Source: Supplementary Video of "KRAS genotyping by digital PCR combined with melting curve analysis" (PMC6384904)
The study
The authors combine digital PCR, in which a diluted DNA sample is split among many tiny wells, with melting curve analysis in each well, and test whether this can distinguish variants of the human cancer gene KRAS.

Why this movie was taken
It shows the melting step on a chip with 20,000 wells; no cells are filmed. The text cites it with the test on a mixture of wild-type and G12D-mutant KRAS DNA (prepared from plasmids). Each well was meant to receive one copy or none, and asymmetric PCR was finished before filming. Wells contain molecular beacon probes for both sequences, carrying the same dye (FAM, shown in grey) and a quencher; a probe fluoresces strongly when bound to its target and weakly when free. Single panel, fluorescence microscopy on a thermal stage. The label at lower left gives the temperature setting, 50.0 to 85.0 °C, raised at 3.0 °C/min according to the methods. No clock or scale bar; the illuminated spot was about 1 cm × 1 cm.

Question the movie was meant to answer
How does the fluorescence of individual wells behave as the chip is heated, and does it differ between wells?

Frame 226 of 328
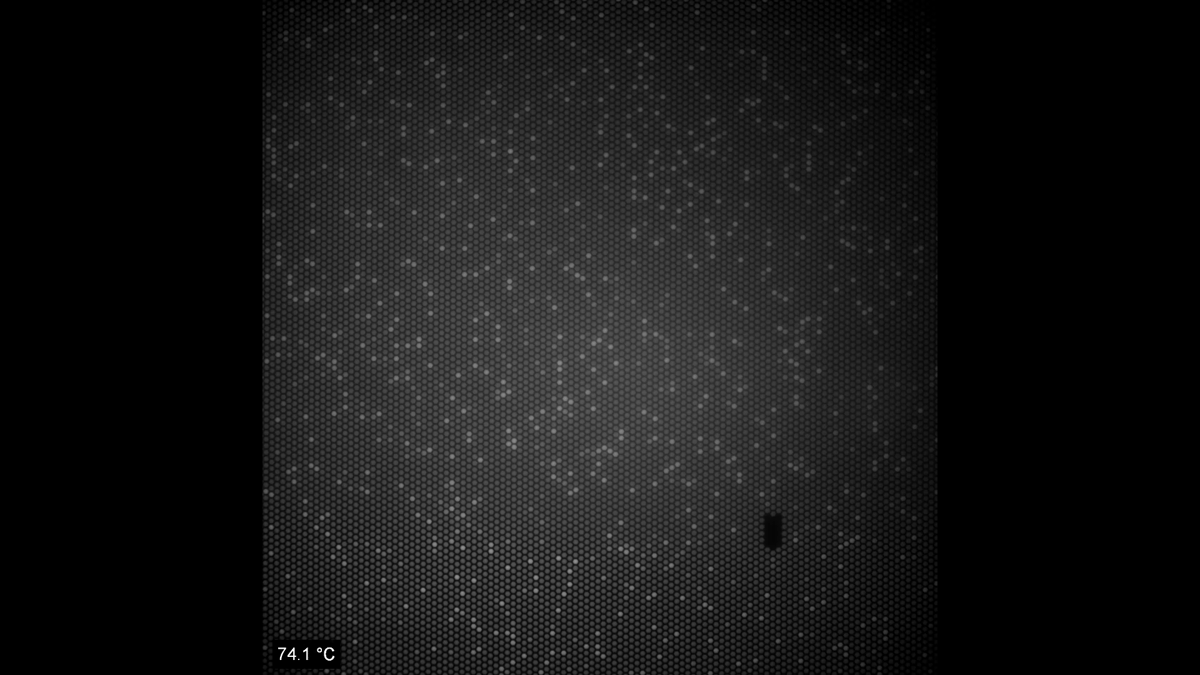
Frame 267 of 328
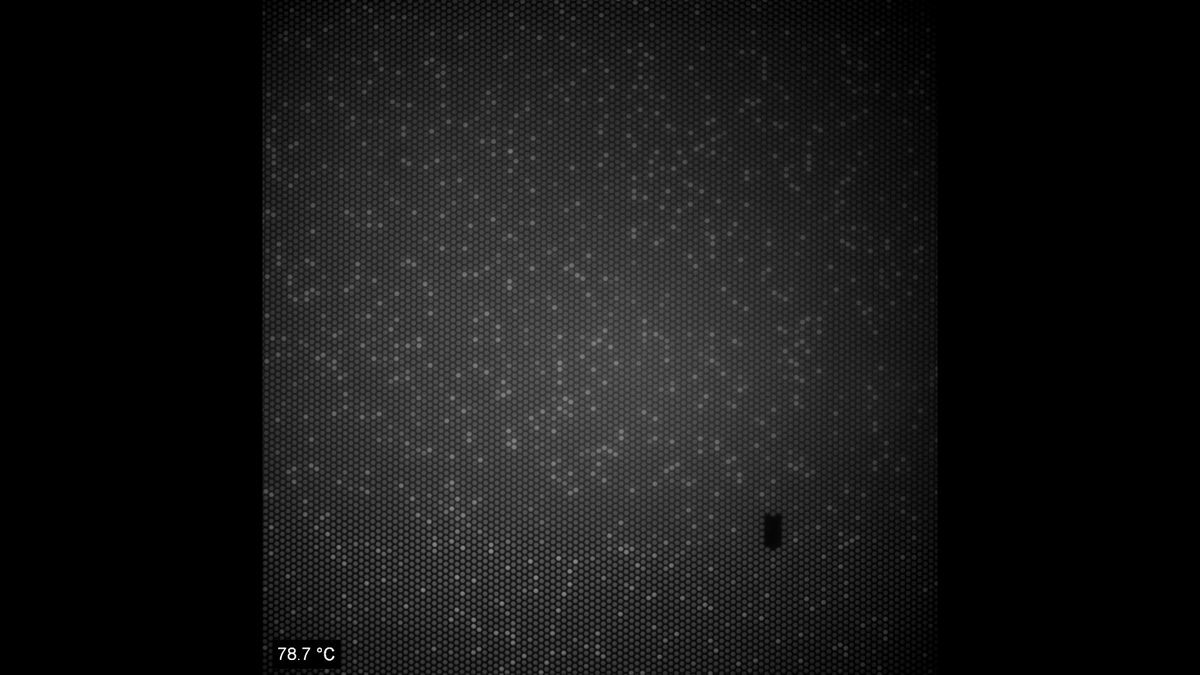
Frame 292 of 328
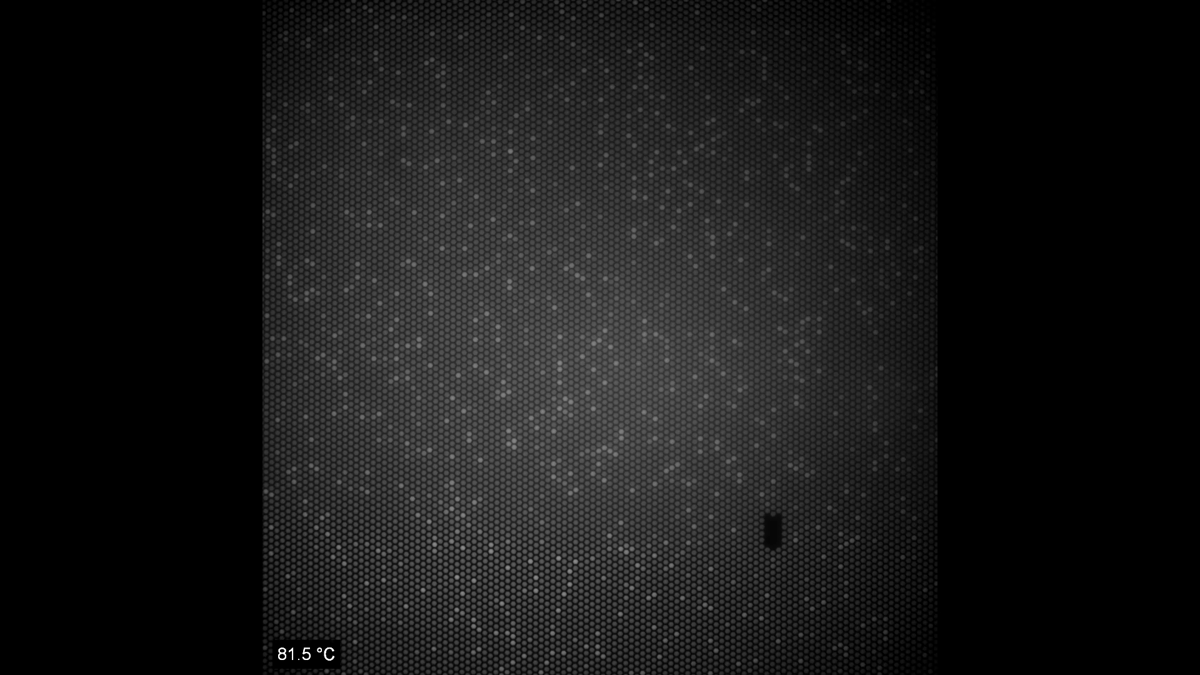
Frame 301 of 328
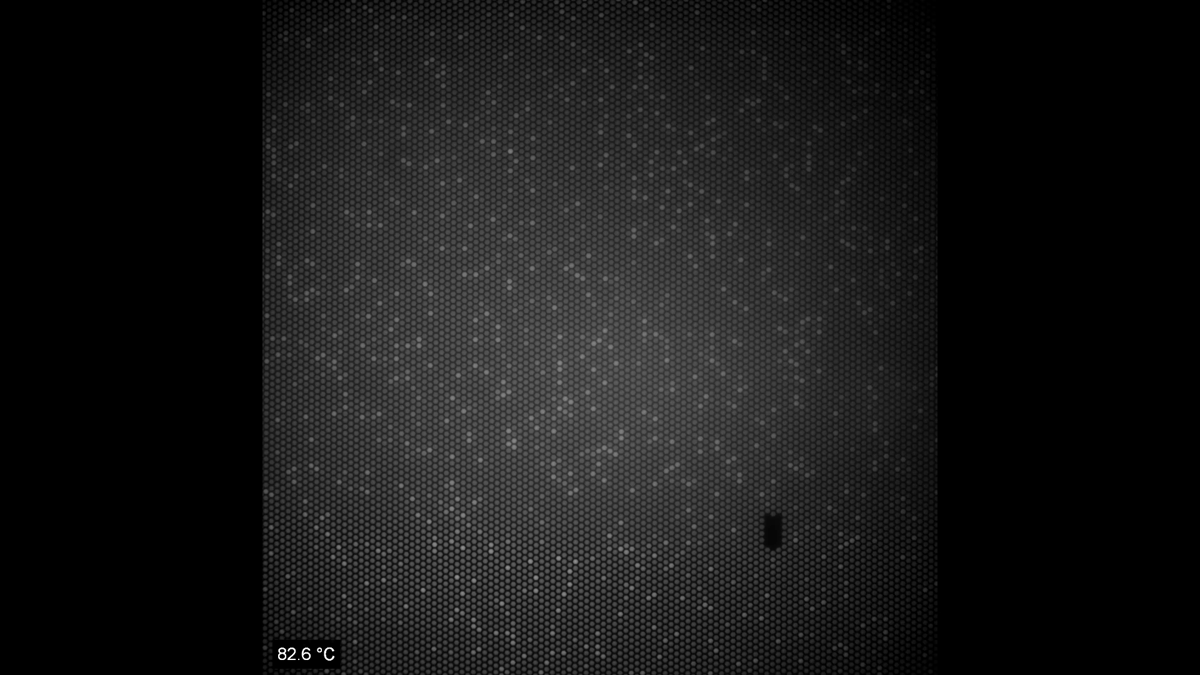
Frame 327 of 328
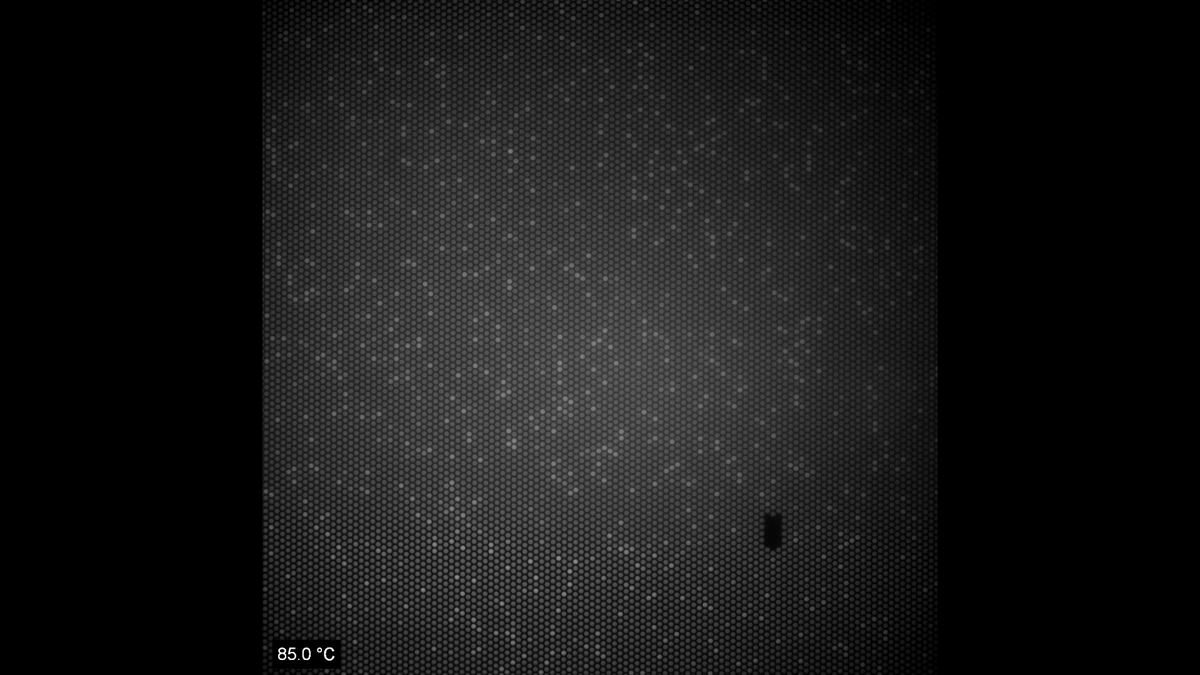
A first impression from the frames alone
Positive wells keep extra glow through about 11 °C of near-plateau after the beacons have melted. Seen: from 74.1 to 85.0 °C the wells that were bright at 50 °C stay brighter than their neighbours, and the excess hardly falls. Known: intact beacons released from their target should behave like those in wells without product, and ordinary duplex should keep dissociating over such a range. Inference: part of the FAM in positive wells no longer depends on binding. Beacons could have been cut by polymerase during PCR or extended or built into product, or amplification products could change quenching. Notes already flagged conflicting literature on beacon cutting, so the cause is open. A residual that does not melt lowers the relative size of the melting signal.

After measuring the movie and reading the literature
Positive wells never go fully dark; wild-type brightest
In one filmed chip, 888 of 895 wells that had amplified KRAS DNA still outshone empty wells after the probes had melted off, and wells melting like wild type kept a larger share of their extra glow than wells melting like the G12D mutant; cut probes are the likeliest cause but were not tested.

The cause of this effect cannot be tested from the movie: there is no enzyme control, no cooling leg, no heating past 85 C and no second movie. What follows separates what is seen from what is inferred.

Seen. Each positive well held amplified KRAS DNA and two beacons. If heating merely released intact beacons, these wells should end like wells without template. They do not: 888 of 895 remain above 3 SD of distant negatives at 84-85 C, against 16 of 5,890 distant negatives. The median excess is 19.4 grey levels at 85 C. It drifts down, to 0.80-0.86 of its 74 C value, so the plateau is not flat.

The first reader missed that the floor depends on allele, as assigned from melting temperature. Wild-type-like wells keep 26% of their 50 C excess and G12D-like wells 17%, in 9 of 9 sectors and at matched brightness; one cut-off sorts 863 of 888. Shifting the G12D curve by 3.3 C does not reproduce the wild-type floor. Compression and display gamma change values, not the order. Floor and hybrid can part: 5 of 749 interior positives end below 10%, and 7 lit wells barely melt.

Inferred. Polymerase cutting of bound beacons is the best explanation, about 60%. The better-binding wild-type probe should be cut more at 60 C, the dye sits on a non-pairing 5' stem, Taq cuts short flaps, and the excess falls while free beacon in negatives brightens.

Several measurements speak against it or are unexplained. Bulk Fig 4C converges with its no-target control, with another mix and shorter 60 C steps. Within each allele the floor still correlates with melting midpoint (0.45). Floor and melt amplitude rise together rather than trading off. Only 21 of 34 wells in the mixed melting window have intermediate floors (all). FAM in duplex melting above 85 C remains open.

The paper says all wells became similarly dark at 80 C; its inset shows faintly brighter positives, and Fig 5B's unnumbered normalisation can hide the floor. The nearest paper opened, PMC3084284, reports a cleavage offset in bulk asymmetric PCR using TaqMan and shared-stem beacons; the same group's later paper says beacons are not degraded. What is left as new is a well-by-well, allele-dependent floor, in one chip: a new case of a known kind.

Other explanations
(a) Unmelted hybrid or a melting tail, about 8%. FOR: floor correlates with melting midpoint within allele (0.45), and WT is still falling at 74-76 C. AGAINST: shifting G12D by 3.3 C does not superimpose (WT 0.259 at 85 C vs G12D 0.171), and both curves flatten.

(b) FAM in full-length duplex melting above 85 C, or beacons held open by product, about 15%. FOR: needs product and scales with it; the ramp ends below the amplicon's predicted 90.8 C, so the movie cannot exclude it. AGAINST: the 3' quencher should block extension (established knowledge); bulk Fig 4C converges already at about 80 C.

(c) More probe, or larger or brighter wells, about 3%. AGAINST: that excess should rise on heating as negatives do; it falls. The floor also follows allele.

(d) Optical glow, compression lag, display nonlinearity, uneven light, about 4%. AGAINST: key-frame, gamma and sector checks; glow onto adjacent negatives only about 0.9 grey level; near-zero-floor positives lie beside ordinary ones. FOR: display scaling is unknown, and the floor fraction correlates weakly with local brightness (-0.24 WT, -0.15 G12D).

(e) Another product effect on dye or quencher (pH, quenching by amplicon), about 10%. Not testable here.

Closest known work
NEAREST: PMC3084284 (opened, passages; its figure not seen). Bulk melting-curve PCR with TaqMan and shared-stem beacons, 5'-nuclease Taq vs Klentaq1, symmetric vs asymmetric; legend and text give cleavage as a fluorescence offset from no-template controls, with melting curves still obtained. Same: beacons, asymmetric PCR, an offset attributed to cleavage. Left as new: the floor seen well by well in digital PCR, and its dependence on allele.
PMC9944920 (opened, passages): same group, same chip and mix; says beacons are 'not degraded by polymerase during PCR'; no residual in the passages read.
PMC12468895 (opened, passages): melting genotyping works with or without 5'-3' exonuclease.
PMC13230210 (opened, passages): Taq cuts probes with 1, 2 and 4 nt 5' flaps, without dNTPs, over 45 min at 50 C; adding dNTPs reduced it.
PMC10667681 (opened, passages): digital PCR with designed RNase H2 cleavage; different mechanism.
PMC7096437 (opened): no matching passage.

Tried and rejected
Floor as a genotype read-out independent of Tm: withdrawn, because of the within-allele correlation.
The first reader's point that the floor lowers the melting signal: no trade-off found across wells.
First Tm estimate (steepest slope) was pulled by key-frame steps and hid mixed wells; a half-drop temperature replaced it, but it snaps near 67.1 C, so most of the 81 'mid' wells there are probably ordinary wild type. A narrower window left 34.
The first dim-well list (75) was mostly edge wells and neighbours of positives; requiring more than 12 px from positives left 5, one decaying to zero. Row 151, column 510 has a 50 C excess of 1.16, so was counted as positive, yet hardly melts.
Many low-floor positives lie near the analysed edge, so only 5 interior ones are used. One tracking call failed on a library argument; tile tracking slipped one well row in places and was fixed by rejecting outliers.

